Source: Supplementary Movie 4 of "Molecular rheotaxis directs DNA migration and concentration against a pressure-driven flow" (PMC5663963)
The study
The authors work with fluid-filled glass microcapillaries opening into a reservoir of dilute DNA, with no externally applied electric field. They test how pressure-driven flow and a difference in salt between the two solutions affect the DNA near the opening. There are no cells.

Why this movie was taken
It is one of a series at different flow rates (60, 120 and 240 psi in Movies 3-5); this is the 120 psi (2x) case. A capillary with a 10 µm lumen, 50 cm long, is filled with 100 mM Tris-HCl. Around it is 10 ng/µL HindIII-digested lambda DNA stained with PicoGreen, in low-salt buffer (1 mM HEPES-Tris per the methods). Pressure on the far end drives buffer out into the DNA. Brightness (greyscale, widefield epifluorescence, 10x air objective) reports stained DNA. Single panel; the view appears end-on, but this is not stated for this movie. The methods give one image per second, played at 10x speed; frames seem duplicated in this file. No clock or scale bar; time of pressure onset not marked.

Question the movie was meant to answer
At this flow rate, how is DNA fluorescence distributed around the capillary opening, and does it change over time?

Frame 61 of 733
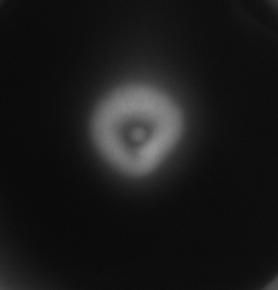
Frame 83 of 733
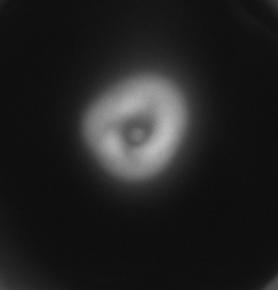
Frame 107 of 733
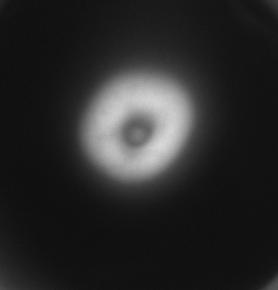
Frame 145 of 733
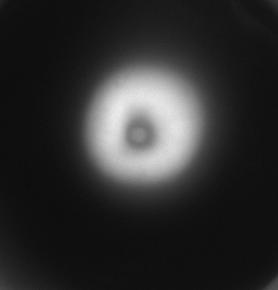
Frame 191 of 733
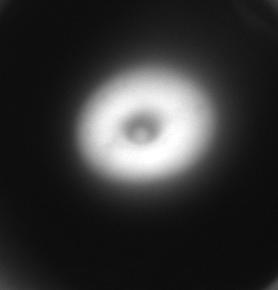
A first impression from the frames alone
One rhythm survives while the distortion passes from three lobes to two to a one-sided lean. Seen (notes and sheets): the outline is a triangle at 83, a rounded square or oval at 105-107, a tilted oval with an off-centre core at 168-191, and a one-sided cloud at 231-251. The notes measure a recurrence of about 10-12 frames throughout. A rigid pattern turning at fixed angular speed would recur at different intervals for three, two and one lobes, so the shared interval suggests a common clock exciting successive shapes. Inference: the clock could be the time for salt or DNA to be replenished near the mouth, or an external pulsation in the pressure supply. Flow leaves the mouth region far faster than this, so transit time alone does not set it.

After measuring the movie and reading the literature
A ripple circles a DNA ring, then reverses
In one movie, the ring of DNA that gathers around a tiny outflowing glass tube carries a ripple that circles the mouth, first three-cornered and then oval, changes its timing, and later turns the other way; what drives it was not tested.

What cannot be tested comes first: there is one run at 120 psi, with no pressure, flow or field record. Cause and spontaneity are therefore inference.

DNA gathers in a ring around the mouth of a capillary from which salty buffer flows into a dilute sample. The first reader proposed one clock exciting three lobes, then two, then a lean. I traced the ring's outline in every distinct image and decomposed it by angle.

The rhythm is real. One sinusoid explains 60-71% of the outline's motion around frames 75-111 and 74-89% around 171-243, against 26% for smoothed noise. In several windows modes 1-3 share a period, also about the ring's own centre; around 123-171 the by then tiny mode 3 does not. Nor does one beat survive. It runs at 12-13 frames, loses order near 111-131, restarts at about 9, climbs to about 11.5 and ends at 10.3. The three-lobed part fades, but two-lobed and sideways parts are there all along, and the last strong oscillation is two-lobed. The lean is mostly slow drift.

The stronger finding is rotation, with one reversal in one movie. Early on the phase winds three times around the ring, turning clockwise. It is mixed by 207-219; then a two-lobed wave turns counter-clockwise. The reverse part of mode 2 goes from 2% to 73% of its variance. Modes do not all switch together: mode 3 leans to the reverse sense by 161-201, and mode 1 did at 59-81.

An external clock is disfavoured, not excluded. Brightness carries no matching signal, but mean radius does carry a weak one (0.1-0.4 px against 1.4-2.1 px for shape). An off-centre ring changing shape could produce that; so could a pulsing pump. A pump would not explain a reversing rotation. Of three flow movies analysed, only this one has the rhythm; 240 psi has a slower irregular wobble. With one run per pressure this is no flow law.

My reading is an instability of the ring itself (55%). Off-centre, one oscillating mode would contain several angular components at one frequency. The salt contrast and the simulated 40 V/cm field make an electrokinetic driver plausible; estimated Reynolds number 0.05 excludes inertia. Debris or buoyancy may contribute.

The paper reports a donut and occasional detachment; Supplementary Figure 4 shows one near-round ring from this movie. Its "30 sec" looks like frame 145-200, so seconds are uncertain. The nearest other paper opened has externally driven waves at a conductivity interface. What is left as new is the rotating, reversing wave. Logged pressure, faster imaging and tracer beads would settle the driver.

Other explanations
1. External pressure, pump or lamp clock (about 15%). For: shared period in several windows and a weak in-step mean-radius signal, although an off-centre deforming ring would also give this. Against: the period slips, axial pulsation does not choose and reverse a rotation sense, and 60/240 psi lack the rhythm. A lamp is disfavoured by brightness. Pressure log missing.
2. Tip or stage vibration, or debris on the rim (about 12%). Lumen spot is still by eye, not tracked; translation cannot make three lobes. Streaks inside the ring at 85-121 leave attached debris open.
3. Alias of faster motion (about 10% for the period, under 5% for the reversal): 5-6 images per cycle, smooth change between images, and apparent frequency stays nearly unchanged through the reversal.
4. Salt/DNA refill clock, the reader's idea (about 8%): filling and emptying would show mainly in radius, where the signal is weak.
5. Buoyant plume or bath drift as a contributor (10-15%, overlapping): could set the slow lean, also up-screen at 240 psi.

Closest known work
PMC5663963 (opened): same movie; donut and occasional detachment. Not there: rotation, period, reversal.
PMC5390253 (opened in passages): nearest known physics, periodic then chaotic electrokinetic waves at a conductivity mismatch above 175 V/cm. Differs: external field, straight channel, ferrofluid, no ring. Left as new: a rotating, mode-changing, reversing wave on a DNA ring with no applied field, in one movie.
PMC7281587 (abstract only): random vortices in ion concentration polarisation under normal flow.
PMC10416570 (abstract only): diffusiophoretic accumulation into symmetric stripes in flow.
Search covered open PubMed Central titles and abstracts only; most fluid-physics journals were not reachable.

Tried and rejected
A constant clock (period about 12.5, 9, 11.5, 10.3). Rigid rotation of one shape (modes share frequency in several windows, not angular speed). Repeated frames (no zero difference). Off-centre origin as the whole cause (modes persist about the centroid). Lamp flicker (no matching brightness peak). Outline tracing failed at 240 psi because the ring leaves the frame; fixed-radius brightness was used and recovers the main rhythm at r=45 (60-82%). Not done: numerical lumen tracking, direct time-base match to Supp. Fig. 4, pressure comparison (no data).

